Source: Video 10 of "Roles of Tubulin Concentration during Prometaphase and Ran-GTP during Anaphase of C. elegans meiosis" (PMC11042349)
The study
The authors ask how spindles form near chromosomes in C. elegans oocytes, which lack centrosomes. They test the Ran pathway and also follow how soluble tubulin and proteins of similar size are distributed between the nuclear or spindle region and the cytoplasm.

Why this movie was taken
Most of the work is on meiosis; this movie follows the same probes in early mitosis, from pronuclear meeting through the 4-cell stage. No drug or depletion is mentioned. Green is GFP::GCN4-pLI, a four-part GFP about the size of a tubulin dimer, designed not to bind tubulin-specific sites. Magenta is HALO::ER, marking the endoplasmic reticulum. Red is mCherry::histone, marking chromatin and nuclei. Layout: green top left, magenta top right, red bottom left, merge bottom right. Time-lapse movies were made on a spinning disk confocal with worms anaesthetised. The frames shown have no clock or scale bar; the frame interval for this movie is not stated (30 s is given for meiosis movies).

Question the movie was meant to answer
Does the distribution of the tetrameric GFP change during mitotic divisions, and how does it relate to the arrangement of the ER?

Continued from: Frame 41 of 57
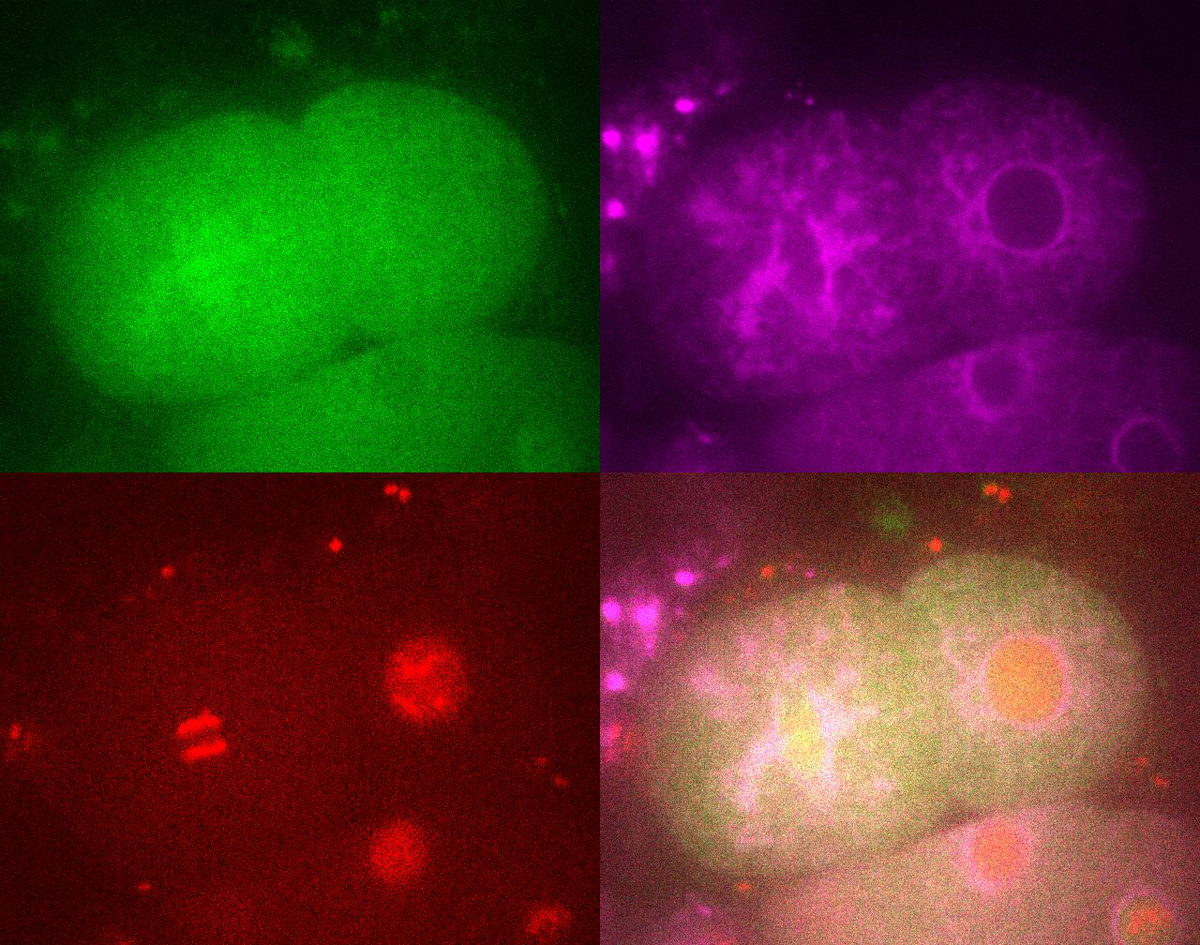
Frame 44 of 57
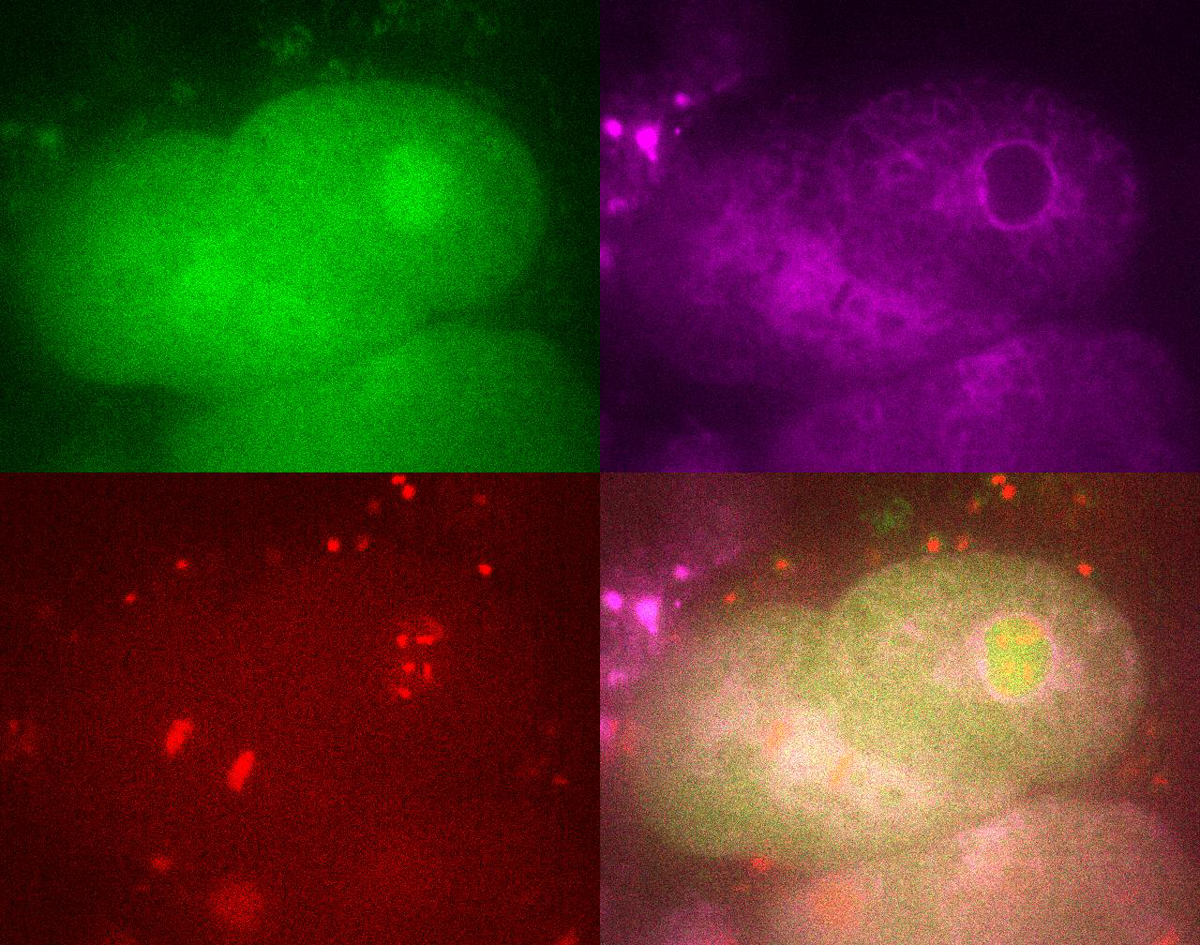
P1 now loses its nuclear barrier, in the third round of the GFP cycle after the zygote and AB. Its nucleus is still full of soluble histone as AB's chromatids separate, although tetrameric GFP has already crept about 5% above the cytoplasm. Within one frame the haze then drops by more than half, leaving compact, unaligned chromosomes, while GFP jumps to over 20% and then about 30% above the cytoplasm. This opposite movement suggests two-way leakage, though the HALO::ER rim still looks closed, and a slow leak seems to precede the abrupt opening. AB, already in anaphase, shows no matching accumulation at this time, so the timing follows each cell's own cycle. The P1 compartment then shrinks and flattens, with ER gathered on its AB-facing and posterior sides, probably marking poles along the long axis.

In AB, the chromatid sets move apart and their axis swings obliquely, while P1 slides over one side of AB. The elongating spindle is probably skewing inside the confining eggshell, beginning the rhomboid four-cell arrangement. HALO::ER now crowds between and around the chromatid sets, leaving a narrow slot at each, and GFP enrichment is only broad and weak. No AB furrow is clearly evident yet.

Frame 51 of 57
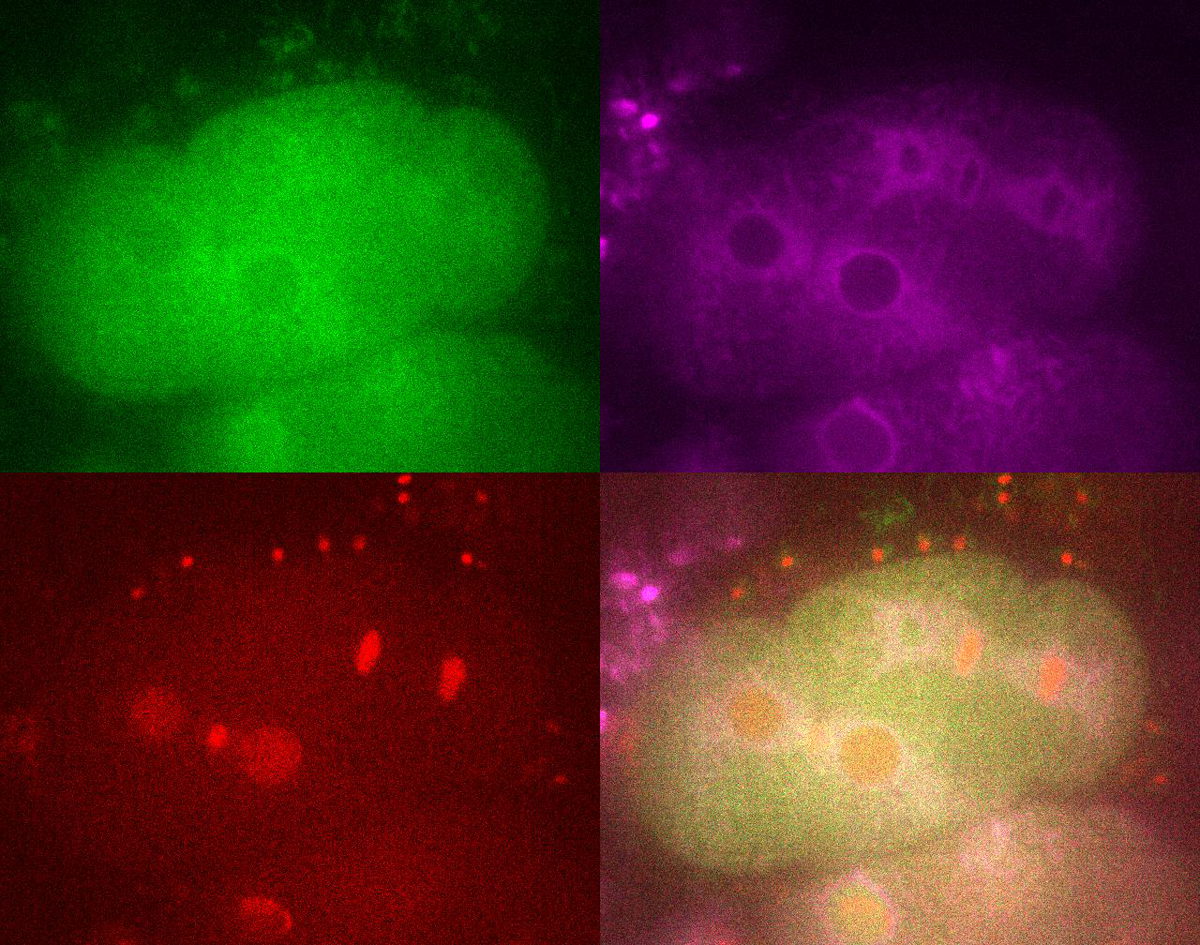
P1 completes metaphase and anaphase and is starting to cleave, while AB divides and its daughters rebuild their nuclei. P1's chromosomes align rapidly and tetrameric GFP stays concentrated around the plate, about 30% above the cytoplasm, within an elongating HALO::ER rim. Once the chromatids separate and ER closes in along the spindle, the enrichment largely disappears, again tying it to an ER-bounded volume. ER now lines narrow compartments around the chromatin and rings an ER-poor zone at the anterior pole, probably the centrosome; unlike the zygote's posterior pole, it shows no clear GFP excess. The furrow lies toward the posterior, consistent with a smaller P2 and larger EMS.

An AB cleavage furrow notches the cell edge in line with the gap between the two chromatid sets, soon after they part, though the membrane deeper between them is not resolved. AB's daughter nuclei exclude GFP by about 10% while still small and barely rounded, and the deficit hardly changes as they expand inside closed rims, so chromatin-tight envelope assembly probably matters more than later dilution. The histone spot between them may be a polar body, though lagging chromatin remains possible.

In the neighbouring embryo, a nucleus gains GFP inside a visible ER rim as its histone haze falls, repeating the barrier-loss pattern.

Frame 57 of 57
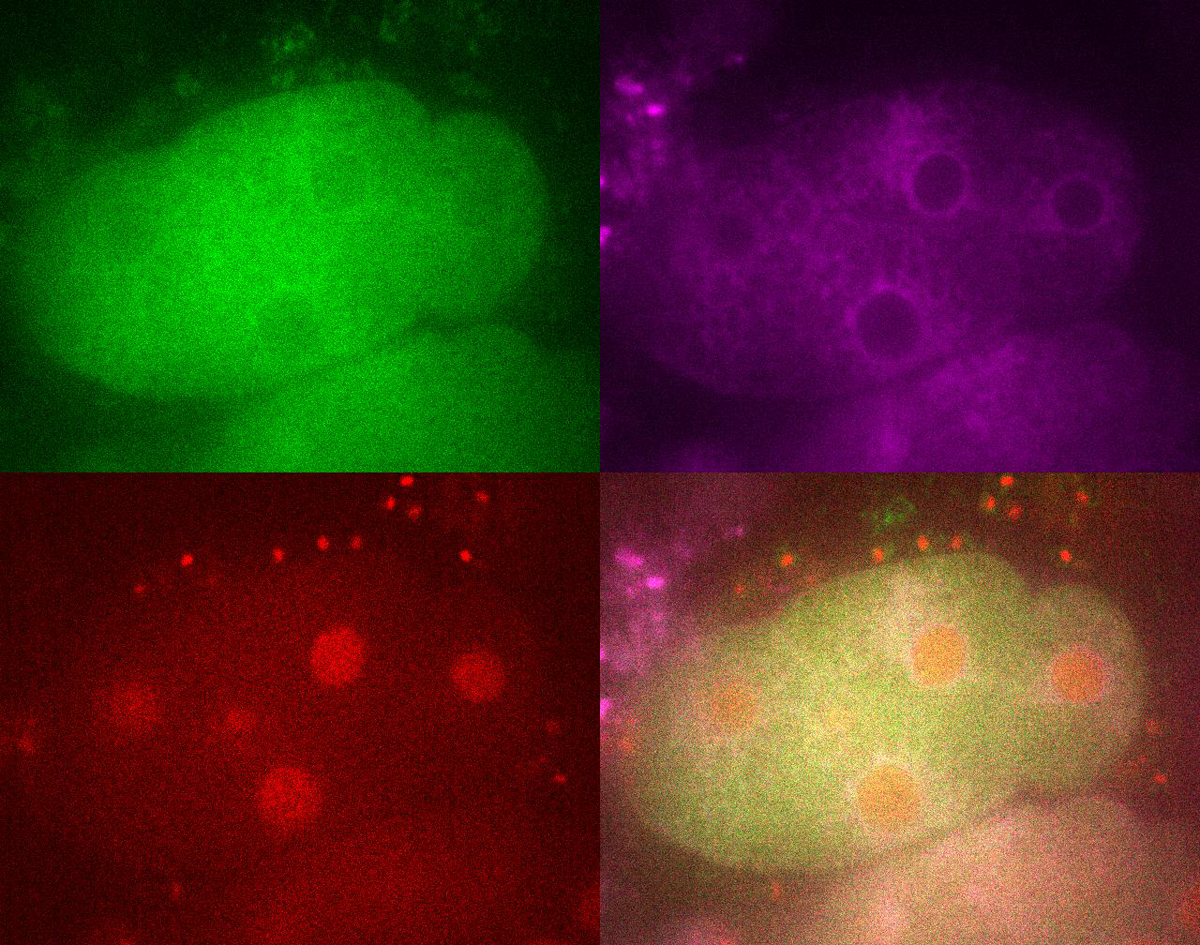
P1's daughters, EMS and P2, leave mitosis and rebuild nuclei, so probe exclusion has now returned after all three divisions, of the zygote, AB and P1. Their bar-shaped chromatin loosens mostly over the first half of the interval, and the narrow HALO::ER compartments swell into round, closed nuclei. Tetrameric GFP is depleted by about 5% around P2's chromatin early on and in EMS slightly later; both deficits stay shallow, mostly 6-8%, and ABp remains about 9% low. Together these cycles link enrichment to open-barrier mitosis within an ER boundary, and exclusion to resealed nuclei; volume exclusion by organelles remains an inference.

The EMS and P2 nuclei move apart, EMS toward its probable centrosome as the ER ring there collapses into a patch, fitting dynein-driven nucleus-centrosome attachment known elsewhere. ABp's nucleus also moves away from ABa's, leaving four nuclei in a rhomboid. ABa dims, probably by leaving focus. The spot between the AB daughters fades without joining either nucleus, so its identity stays open.

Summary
This *C. elegans* embryo goes from pronuclear meeting to four cells, and each nucleus alternates between sealed and permeable states. Intact envelopes keep tetrameric GFP low inside the pronuclei (frame 1). During zygotic late prophase (about 3-6) the deficit closes, and GFP then becomes enriched as free histone escapes (7-8), before the metaphase plate forms. It stays concentrated within the ER-bounded spindle into anaphase (13), then fades there as that space collapses, while a second patch persists at the ER-ringed posterior pole (13-19). Envelopes reform on the chromatin, and the small new nuclei already hold less GFP than the cytoplasm by frame 20; AB's deficit deepens by 27.

AB leads the next round: it still excludes GFP at 34, reaches the cytoplasmic level near 36 and is enriched from 37 until anaphase at 41. P1 follows, equalising near 41, enriching abruptly at 43 and starting to cleave by 51. The four nuclei end in a rhomboid at 57, with GFP depleted again, though only slightly in P1's daughters. Sealed pores probably explain exclusion. Enrichment probably follows when a leaky ER boundary admits soluble proteins but keeps out yolk and mitochondria. With no stated frame interval, the timing can only be given in frames.

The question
The movie clearly shows that the distribution changes: tetrameric GFP is excluded in interphase and early prophase (1, 27, 34 in both cells), equalises late in prophase (6, 36 in AB, 41 in P1), is enriched until anaphase (8-13, 37-41 in AB, 43-47 in P1), then is excluded again (20, 46-57). The zygote, AB and P1 all repeat this.

It only partly answers how the ER is involved. Enrichment coincides with an ER-enclosed, permeable compartment and declines as ER closes in. ER around a sealed nucleus does not enrich GFP, so enclosure alone is insufficient. The zygote's posterior pole, also ringed by ER, is enriched too. Without disrupting the ER or imaging organelles, the movie cannot show that ER causes the enrichment, or exclude weak binding.

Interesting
1. GFP reaches the cytoplasmic level before free histone leaves, in the zygote (6), AB (36) and most clearly P1 (41-42); then histone falls as GFP jumps, while the HALO::ER rim still looks closed (43). Pores may become leaky in two steps before membranes visibly open. In other work pores come apart in stages, and histone loss is used to mark permeabilisation (PMC10355831). I am fairly confident of the order, less of the mechanism, because histone import could hide an early leak and small gaps could be unresolved. Imaging tagged nucleoporins with inert probes of several sizes would test this.

2. The ER-ringed, ER-poor posterior pole of the zygote gathers GFP about 10% above its surroundings (13-19), and the patch flattens like the centrosome there, whereas P1's ER-ringed anterior pole shows no clear excess (49-51). An ER shell may exclude organelles from a pole as it does from the spindle, or centrosomal material may hold the probe. Confidence is moderate from one plane. Volume imaging with centrosome and organelle markers and a probe of another size would help.

3. Nuclei exclude GFP almost as soon as they form: P1 by 20 and AB's daughters by 46-47, with little change during later growth, whereas AB's deficit deepens from about 4% to 12%. Assembly of membrane against chromatin may displace the probe, with dilution adding to it in some nuclei. Confidence is low to moderate because small nuclei are hard to measure. Total nuclear GFP and volume over time, with nuclear export blocked, would separate displacement, dilution and export.

